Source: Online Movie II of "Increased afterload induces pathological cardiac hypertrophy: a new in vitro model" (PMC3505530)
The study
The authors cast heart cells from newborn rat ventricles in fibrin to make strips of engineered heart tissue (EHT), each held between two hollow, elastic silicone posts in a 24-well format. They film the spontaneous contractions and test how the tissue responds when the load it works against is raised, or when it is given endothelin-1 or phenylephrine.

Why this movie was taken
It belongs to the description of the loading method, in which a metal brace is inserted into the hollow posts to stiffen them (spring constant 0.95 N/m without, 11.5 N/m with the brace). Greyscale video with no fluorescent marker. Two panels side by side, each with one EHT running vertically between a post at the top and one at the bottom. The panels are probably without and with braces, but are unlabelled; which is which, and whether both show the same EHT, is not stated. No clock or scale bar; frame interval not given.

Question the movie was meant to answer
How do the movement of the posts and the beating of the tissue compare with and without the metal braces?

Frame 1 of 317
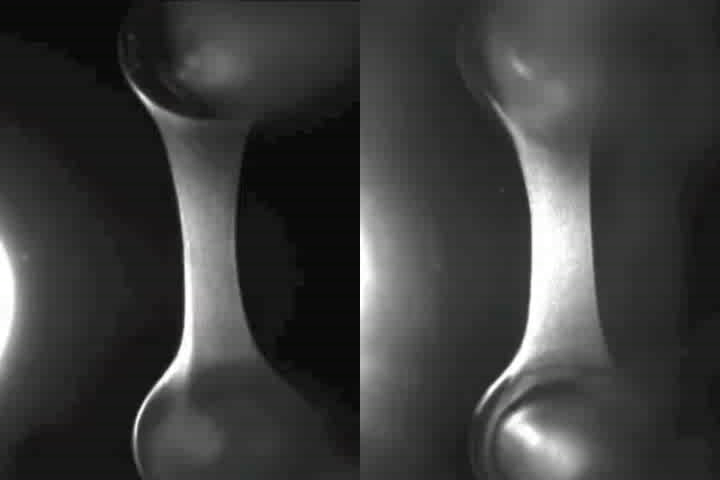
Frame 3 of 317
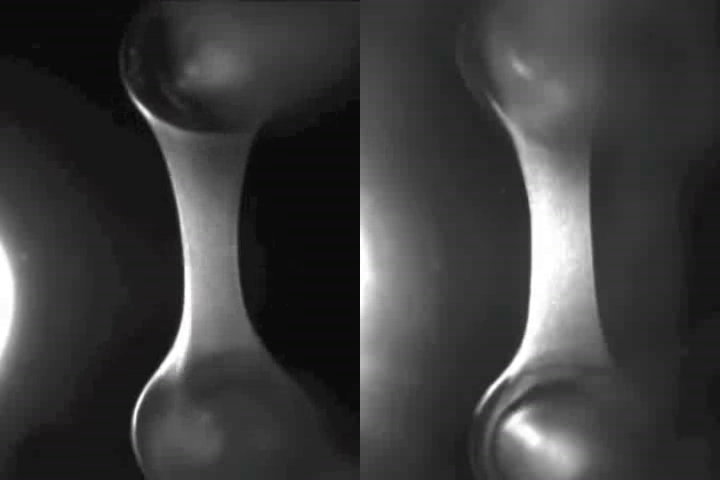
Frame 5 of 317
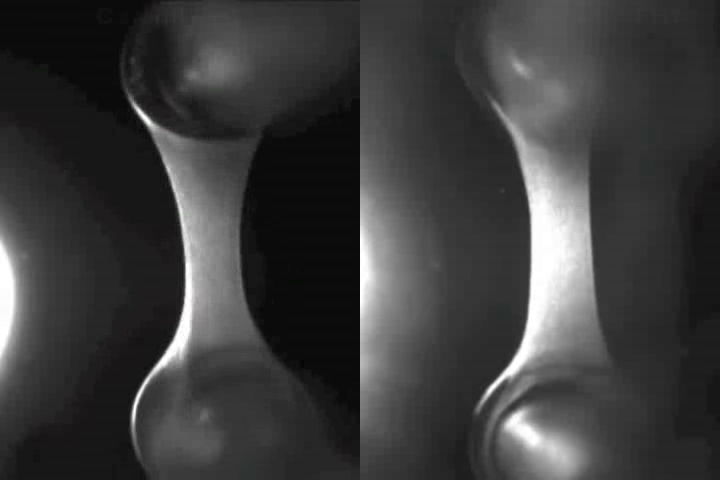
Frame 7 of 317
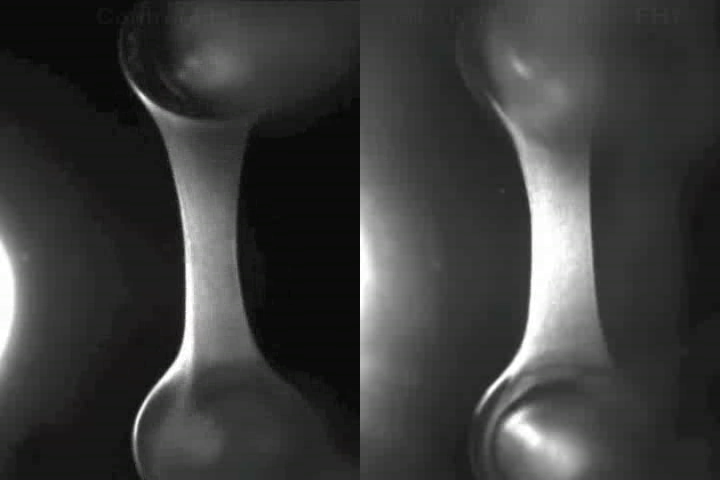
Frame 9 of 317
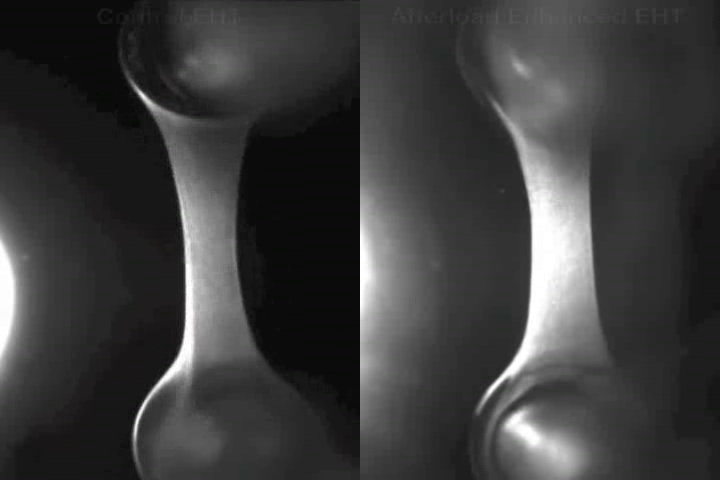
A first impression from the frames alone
Braced muscle goes from electrical or mechanical silence into sustained beating within the movie. The braced strip shows no mechanical beat until frame 32, then beats from frame 33 to the end, while a speck drifting in the bath shows the early images are not frozen. Rat EHTs in other work alternate bursts and pauses, so a normal burst start is the likeliest reading. Two alternatives remain: the brace may alter pause length through stretch-sensitive channels or calcium handling, or cells may have been firing action potentials that produced no resolvable contraction. A viewer who saw only the first tenth of the movie would wrongly conclude that the brace abolishes movement.

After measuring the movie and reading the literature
Braced heart strip resting, then starting to beat
The heart-muscle strip on stiffened posts lies still for the first tenth of the film and then beats steadily, which fits the ordinary burst-and-rest rhythm that the authors themselves describe for both loaded and unloaded strips.

What cannot be tested comes first: with no voltage or calcium signal, no film of the same strip before bracing, and only the tail of one pause, neither the electrical state nor any effect of the brace on pauses can be decided here.

What is seen is clear. The one braced strip is still for frames 1-32, its width steady at about 60.0 px with noise of 0.05 px, and from frame 33 it swells by about 2.4 px with each beat to the end. The first beat is already full size. The softer early images do not hide beats: deliberately blurring later frames leaves the beat fully measurable, and a rhythm search before onset finds under 2% of the later motion.

The still section is not a held picture. A speck in the bath drifts steadily before onset and no two frames are identical. One measurement went against my first account: the speck steps by about 1.2 px at the onset frame. The background shows no step there, and the speck wobbles afterwards, so fluid pushed by the first beat is the likelier cause, though this is inferred.

Pausing does not need a brace. In the other movie, an unbraced strip beats 67 times and then rests for about 1.7 s, with the authors' own force trace flat. The unbraced strip in the main movie never pauses, so the count is 1 of 2 unbraced and 1 of 1 braced. That is too few to compare conditions.

The paper supplies the rest. It states that control, afterload-enhanced and endothelin-treated strips contract at 4 Hz for 10-15 s and then rest for 10-20 s, citing these two movies, and that bracing did not affect the spontaneous rate. Average rates in Fig. 5c do not differ between control and braced strips, although equal averages could hide opposite changes in burst and rest length. Figs 1, 7 and 8 and the supplement add nothing on pauses. A later paper from the same laboratory describes similar bursts with longer pauses.

The first reader's observation and favoured reading are therefore right, and both are already in the source. What is left is a footnote: this single burst opens with a closely coupled pair of beats, 4.6 frames apart and then 8.8 before settling near 7, and relaxation during beating is not quite complete. With one onset and no identified unbraced one, neither can be tied to load.

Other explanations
(1) Held or spliced frames, about 2%. Against: speck drifts before onset, no two of frames 1-32 are identical, and the static background shows no step at 32/33. For: the speck steps about 1.2 px at frame 33; movement of fluid by the beat explains this equally well, and it wobbles afterwards. (2) Action potentials without visible contraction before frame 33, about 2%: untestable without dye; motion at the later rhythm is under 2% of the beat and the first beat is full size. (3) Brace causes or alters this pause, under 5%: one onset with an unfilmed start cannot test it; an unbraced strip pauses too, and time-averaged rate did not differ (Fig. 5c), although equal averages could hide opposite changes in burst and rest length. (4) Compression blur hides beats: rejected by the blur test. These overlap and are rough judgements.

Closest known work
PMC3505530 (source, opened in passages): same pattern and same movies, stated directly; nothing left as new about the pause. PMC4160570 (opened, passages), nearest other paper: rat EHT, 50 nM epinephrine, bursts of 4.4-4.6 Hz lasting 8-10 s with 30-40 s of inactivity; same phenomenon, no brace comparison in the passages read, different medium and pause length. PMC4452796 (opened, passages): neonatal rat monolayers on PDMS 1:20 with occasional pauses between bursts of faster beats; 2D.

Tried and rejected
Whole-panel frame differences were dominated by compression noise in the braced panel and did not show the onset clearly. My first, pixel-level speck tracking suggested no jump at frame 33; finer tracking shows a step of about 1.2 px, so that statement is withdrawn. A second bath feature stayed on the tracker's window border and was not used. Hidden rhythm in frames 6-32: none, while the same test finds later beats. Artificial blur does not abolish the measured beat.

